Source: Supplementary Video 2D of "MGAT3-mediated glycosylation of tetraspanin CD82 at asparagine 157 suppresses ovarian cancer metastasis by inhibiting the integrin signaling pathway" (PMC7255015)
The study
The authors make human ovarian cancer lines stably expressing an empty vector (MCS), Flag-tagged CD82, or CD82 that cannot be glycosylated at asparagine 157 (N157Q), and compare their adhesion, signalling and migration.

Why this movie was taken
It is one of six (2A-F) from a high-content migration assay of stable ES2 cells with or without RGD peptides, which compete with fibronectin for integrin binding. The file carries no label, so which cell line and treatment is shown in 2D is unsure. Cells were serum-deprived for 8 h, trypsinised, seeded on fibronectin-coated wells in 1% serum and monitored for 4 h at 37 °C on an Operetta system. It is a single panel of 34 frames. Cells appear grey on black; no fluorescent marker is stated for this assay and the contrast mode is not given. Coloured lines appear to be software tracks of individual cells; colours are not explained. Frame interval and scale are not given.

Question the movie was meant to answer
How do individual cells move on fibronectin in this condition, and how fast and how far do they travel?

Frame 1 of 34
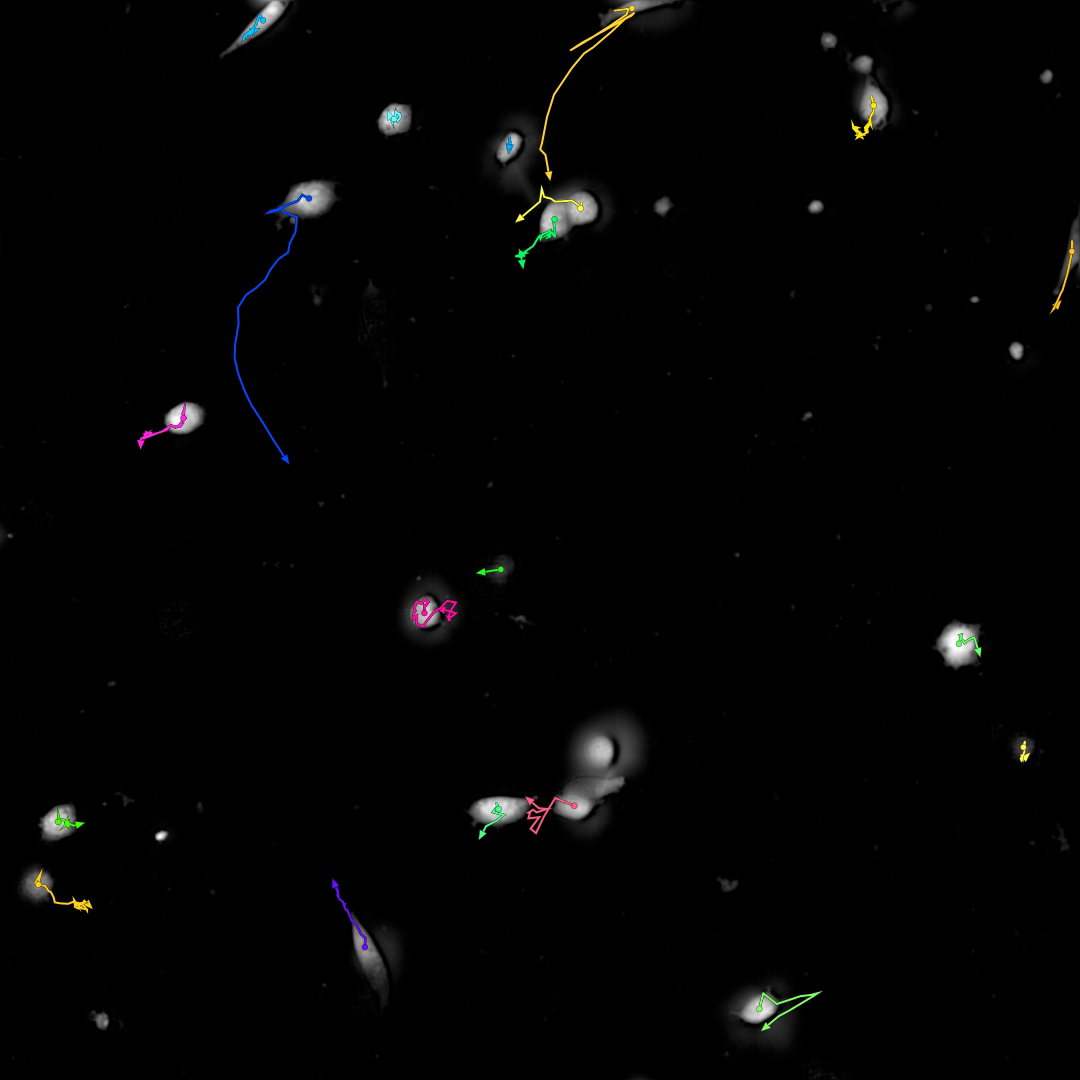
These ES2 ovarian cancer cells are rebuilding their grip on fibronectin after trypsin stripped them from their previous surface. Normally, integrins such as α5β1 bind fibronectin's RGD motif, cluster into adhesions and link to actin; protrusion at the front, myosin contraction and release at the rear then carry the cell forward. In other systems, the tetraspanin CD82 restrains this cycle by organising integrins in the membrane and altering their signalling or trafficking, and N157 glycosylation may tune that effect. The assay asks how CD82 status and RGD competition change motility, but this file does not say which combination we are watching.

The population is sparse and caught at mixed stages of spreading. Many cells are still compact and bright, probably because they are thick and weakly spread (the image resembles quantitative or digital phase contrast). The most rounded, haloed cells may be barely attached, or in mitosis. A few are already elongated spindles with tapered ends, so they have adhered and established an axis. Short protrusions fringe several others. The tracks appear to be drawn in full already: most are short or tangled, with a few long, directed paths, suggesting uneven motility. No movement can be confirmed from this single frame.

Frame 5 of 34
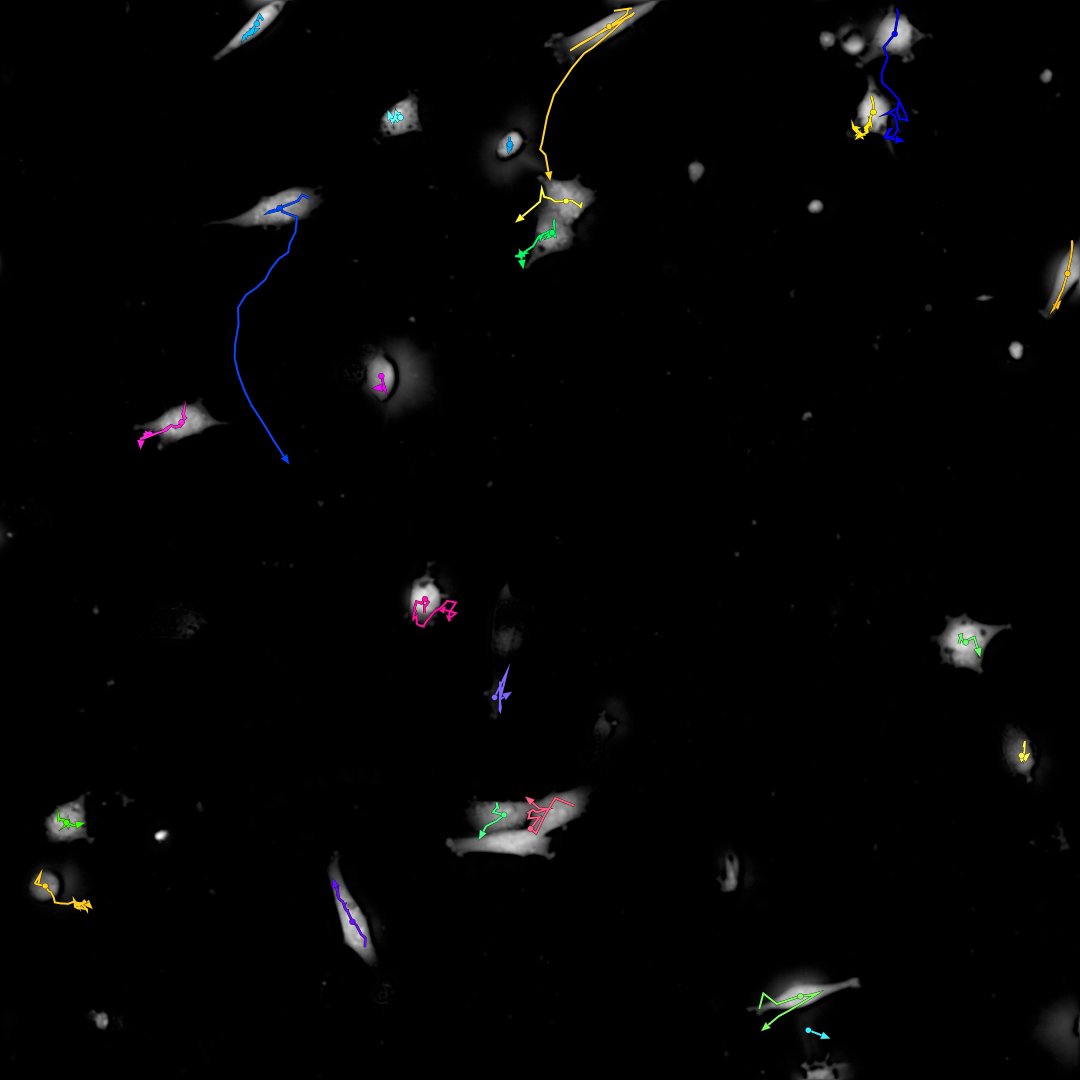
Most of the attached cells are now spreading and choosing an axis. Compact cells have flattened into angular or spindle shapes, as expected when integrins engage fibronectin and, as known from other cells, activate FAK/Src and Rac to drive actin outward. The rounded cell near the lower edge becomes triangular, then a two-ended spindle; the star-shaped cell at the far side has several competing points and barely moves. In the cluster below the centre, one cell slides past its neighbours and stretches alongside them. Travel is still modest, so early effort goes mainly into spreading. The clearest mover is a very thin, faint cell: its central bulge, probably the nucleus, advances about half the cell's own length behind a long leading tip. The software marks only that tip. The flattening of rounded cells makes late attachment likelier than mitosis.

Above the cluster, one or two faint, textured bodies stay near the same spot while their signal comes and goes, so this is probably lost contrast rather than departure. Another haloed cell appears elsewhere, probably loosely attached. Spreading shows that adhesion is not blocked, but does not reveal whether RGD is present.

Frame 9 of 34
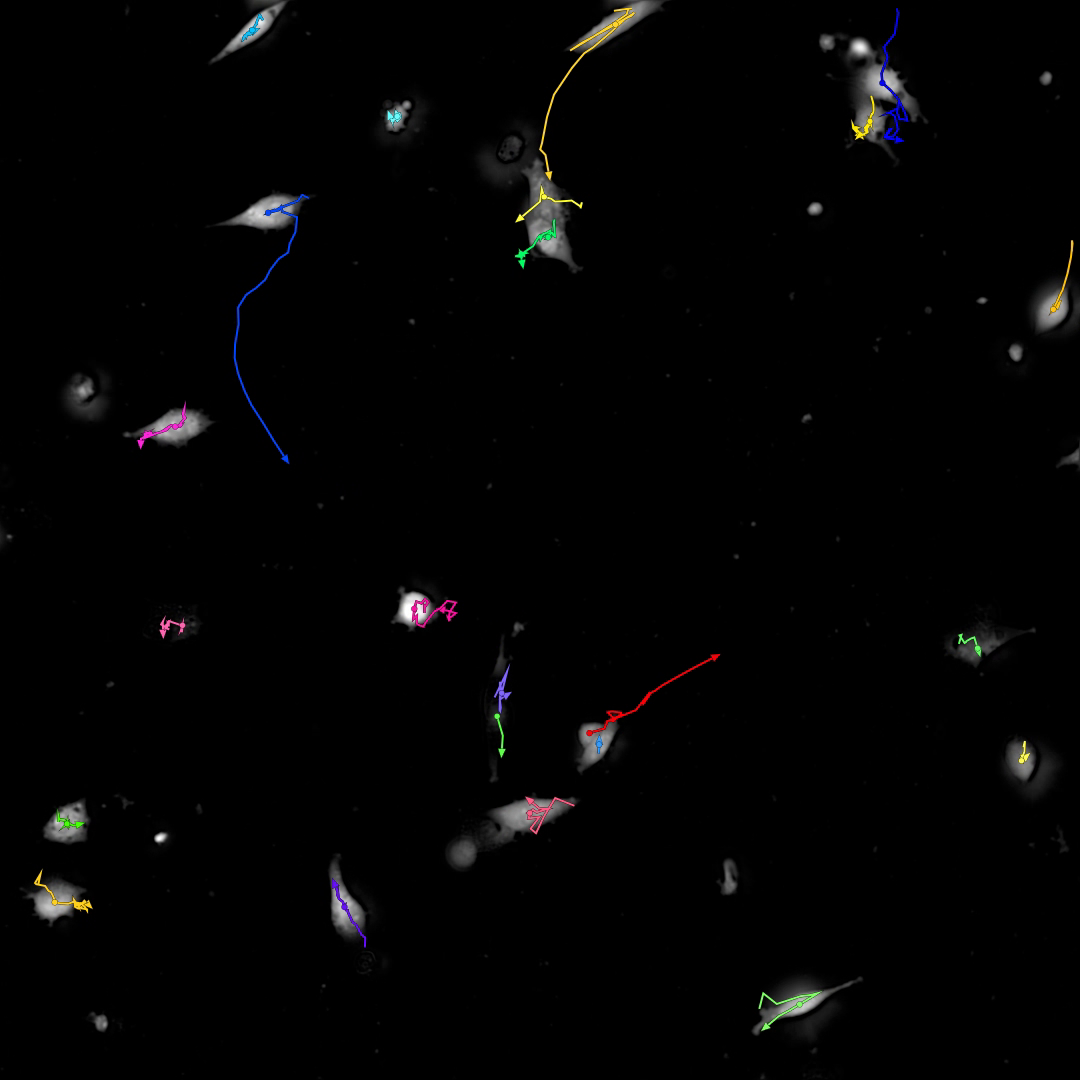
The population is now moving as well as spreading, and adhesion proves reversible. The spindle that slid along the cluster below the centre pulls away, shortens into a bright oval and then rounds up. Adhesion turnover outpacing new attachment, or mitotic rounding, could explain this; no division is seen. A small cell near the top also loses its flattened outline and becomes knobbly, probably blebbing as contractility exceeds its grip, or dying.

Other cells gain ground. The lower-left rounded cell flattens with spiky edges. The faint material above the cluster regains its signal as what look like two bodies lying against each other, then takes on one tapered outline, so this may be two overlapping cells. A cell near the top advances about a body length to meet its neighbour, while the spindle at the far edge draws in into a teardrop, consistent with rear release. In the very thin cell, the nucleus-like bulge keeps following the extending lower tip, so whole-cell migration continues, although the software now divides the cell between two tracks. The haloed cell near the middle vanishes, probably detached.

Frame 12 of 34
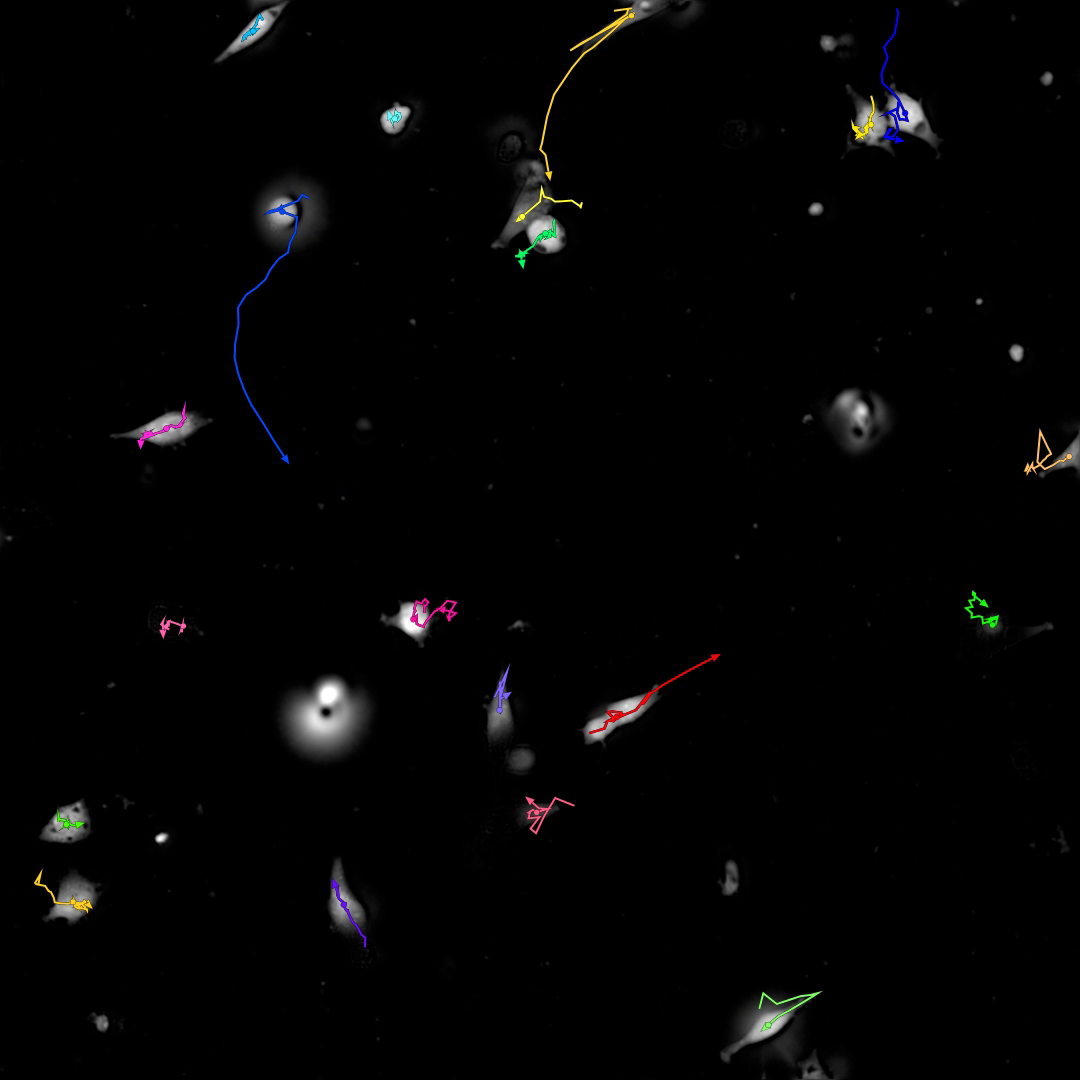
The cells now split between those that turn over adhesions productively and those that lose their grip altogether. The spindle near the bottom completes a migration step: its long tail snaps back first, then the body advances and a new tip extends ahead, as expected when myosin contraction breaks rear adhesions while the front holds. The teardrop above the lower cluster stretches into a spindle, while the very thin cell draws in and thickens its rear as its nucleus-like bulge moves on ahead.

In contrast, the upper-left spindle withdraws its tail and rounds within one frame, then stays haloed; one partner in the upper cluster rounds later while its neighbour extends. Detachment or mitotic entry could explain either, since no division is visible. The far-edge teardrop rounds and disappears, so its earlier retraction probably reflected failing adhesion rather than the rear release I suggested.

The broad cell below the centre and the star-shaped cell both fade, but textured outlines remain in place, so they have probably lost contrast rather than their grip. Rounded cells appear and vanish between frames, probably drifting, so long displacements need not mean crawling.

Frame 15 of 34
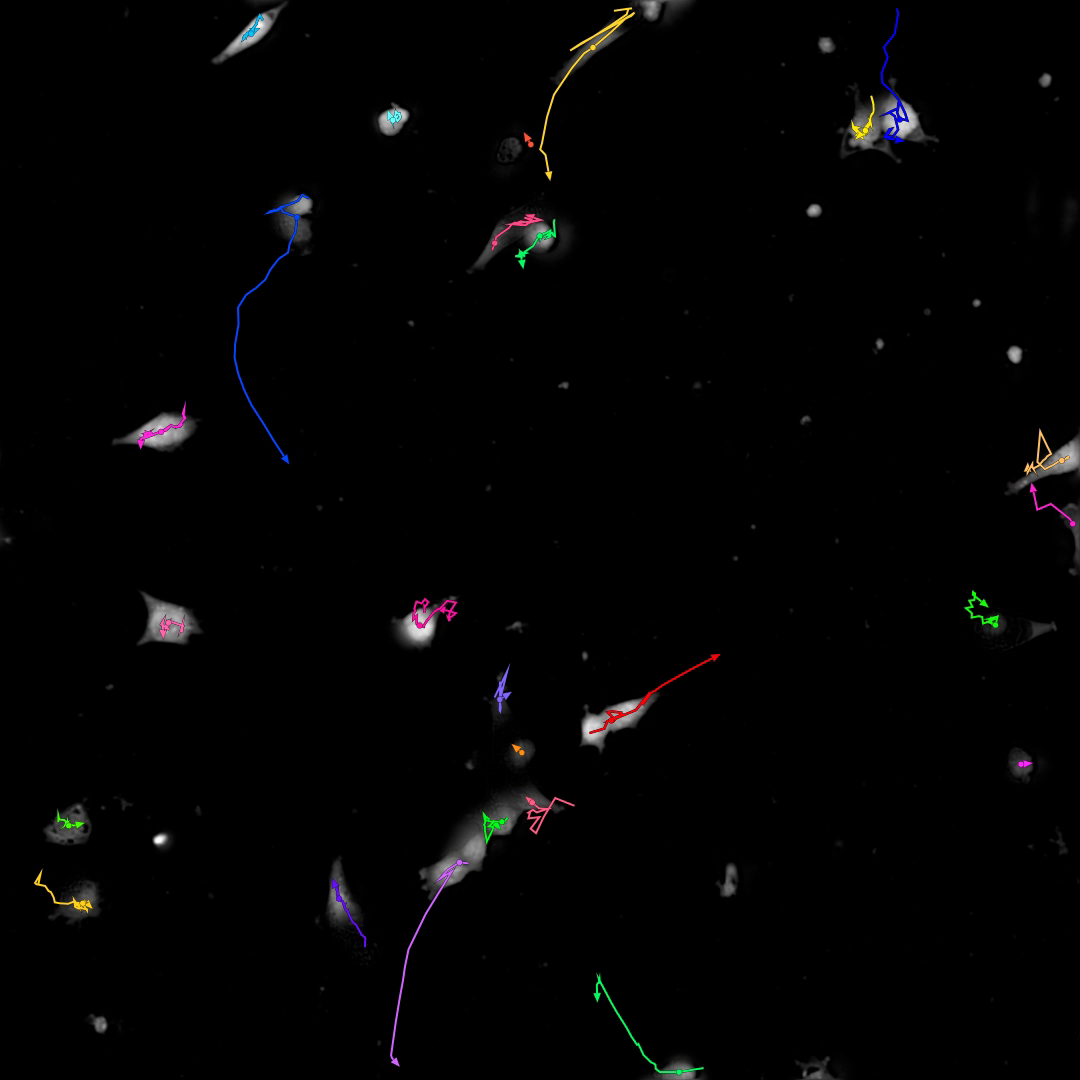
The cells keep remodelling their grip, with protrusion in some and contraction in others. In the upper cluster, the flattened cell extends a long process away from its rounded partner, and the cell at the upper edge stretches into a narrow spindle and moves inward, consistent with actin-driven protrusion on firm adhesions. The central teardrop-turned-spindle instead thickens at one end with little net advance. The spindle near the bottom loses its tail and rounds while travelling well over its rounded diameter, so part of that journey may be drift.

The rounded upper-left cell almost vanishes for one frame, then appears as two touching bodies. Division is possible, but blebbing or a second cell settling would look similar.

Several apparent losses and gains of grip are probably lapses of contrast. The star-shaped cell keeps its long process and a faint outline while its body signal is gone, so it has not simply rounded. The middle cell disappears for one frame and returns in place. A well-spread, four-cornered cell emerges from a faint trace within one frame, too abruptly for new spreading, and a chain of cell bodies reappears where the broad cell below the centre had faded.

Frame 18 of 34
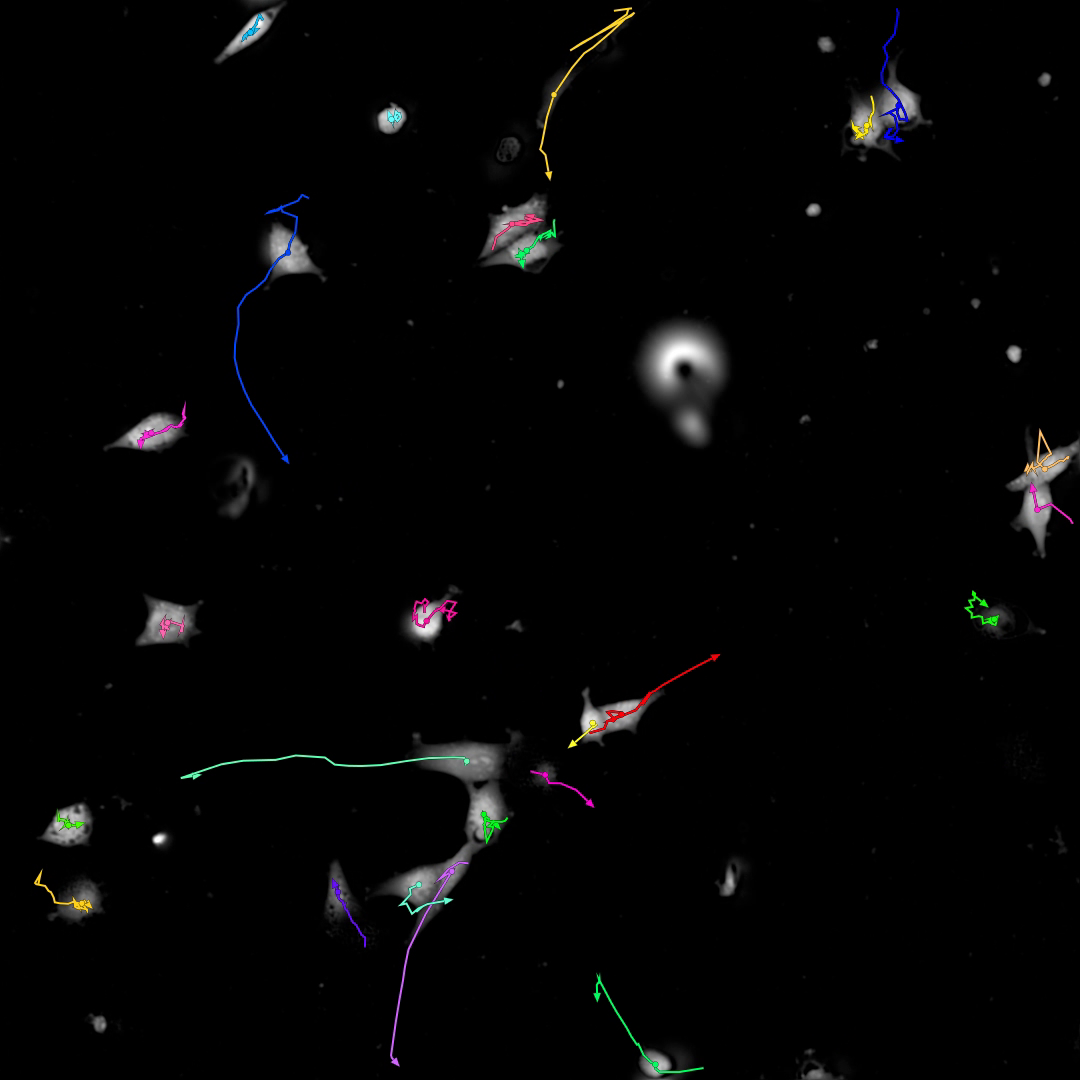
Several cells that had rounded are regaining their grip, so rounding here is often a reversible loss of adhesion. The upper-left cell, which had looked like two touching bodies, becomes a single compact mass, then a triangle with pointed corners that moves along its path; this argues against the division I considered. In the upper cluster, the rounded partner flattens and aligns beside its neighbour, as expected when integrin contacts re-form and actin protrusion resumes. The spindle from the upper edge keeps crawling toward that cluster, its front advancing a little less than half a body length.

The chain below centre resolves into separate cells: its lower end opens into two diverging bodies, while a broad cell emerges at its upper end and spreads sideways. Overlapping cells sliding apart explain this best, although contrast dropout hid part of it.

At the far edge, a cell moves inward and meets its neighbour, lying across it. The central spindle gains a rear protrusion and a second track at that end, in keeping with two overlapping cells. The rounded cell near the middle stays put, showing how unevenly motility is distributed.

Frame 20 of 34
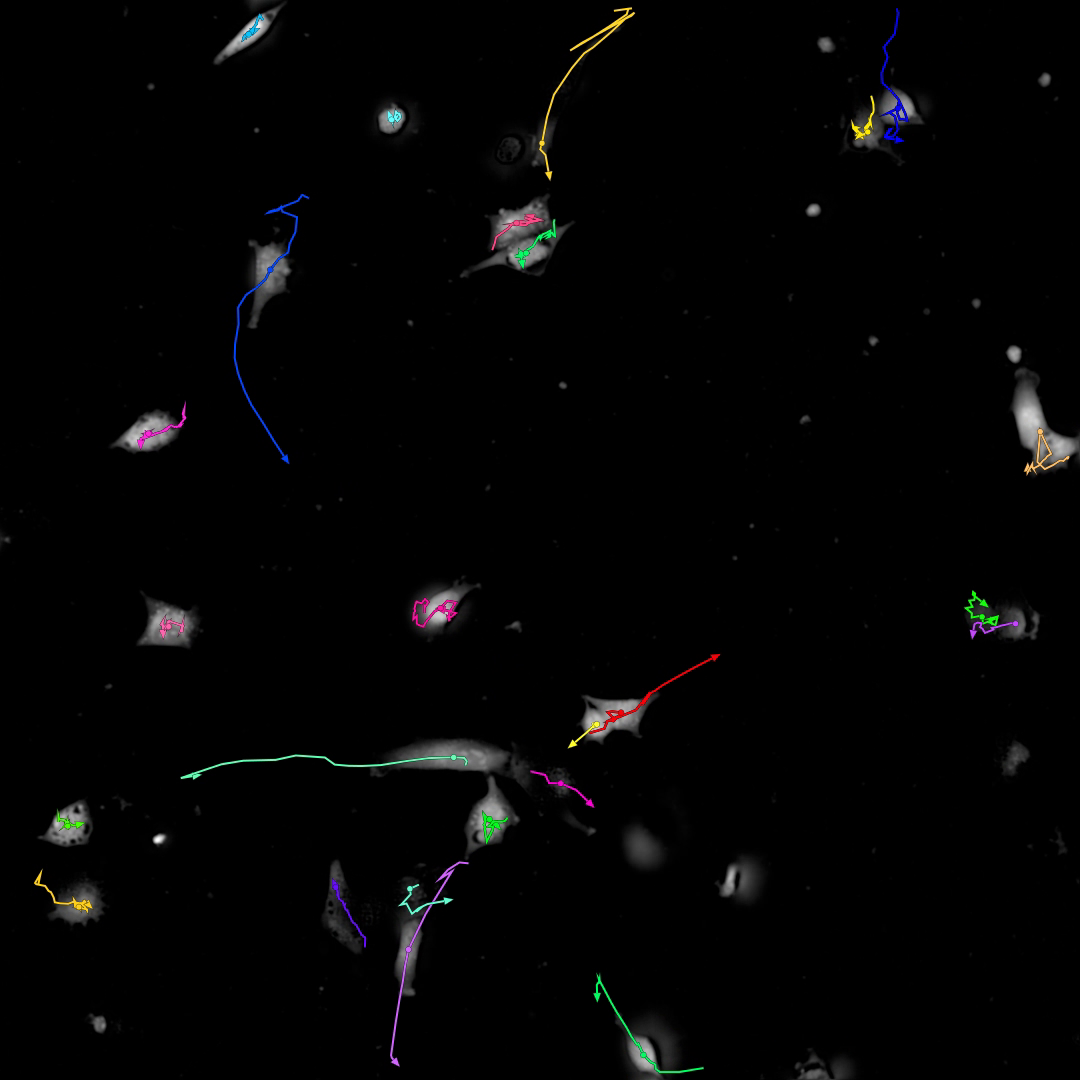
The cells are now turning restored adhesion into directed migration, and meeting a neighbour does not always stop them. At the far edge, the lower of the two crossing cells keeps its course past its partner and emerges beyond it behind a broad, thin front, probably actin-driven. Contact therefore causes no lasting stop here. The software drops its track and shifts the partner's to the join between them, so that jump is not real movement. The spindle from the upper edge presses on toward the upper cluster, although only its front is clear and its rear shows as a faint outline.

The upper-left cell first compacts, then stretches a long process along its path, as if contraction reset its front. In the chain below centre, the lower cell slides free and advances downward while the upper cell elongates sideways. This supports separate cells parting.

The rounded cell near the middle flattens into a two-ended shape, whereas the right-hand cell of the upper-right pair draws in most of its points and becomes nearly round. Grip is still being gained and lost cell by cell.

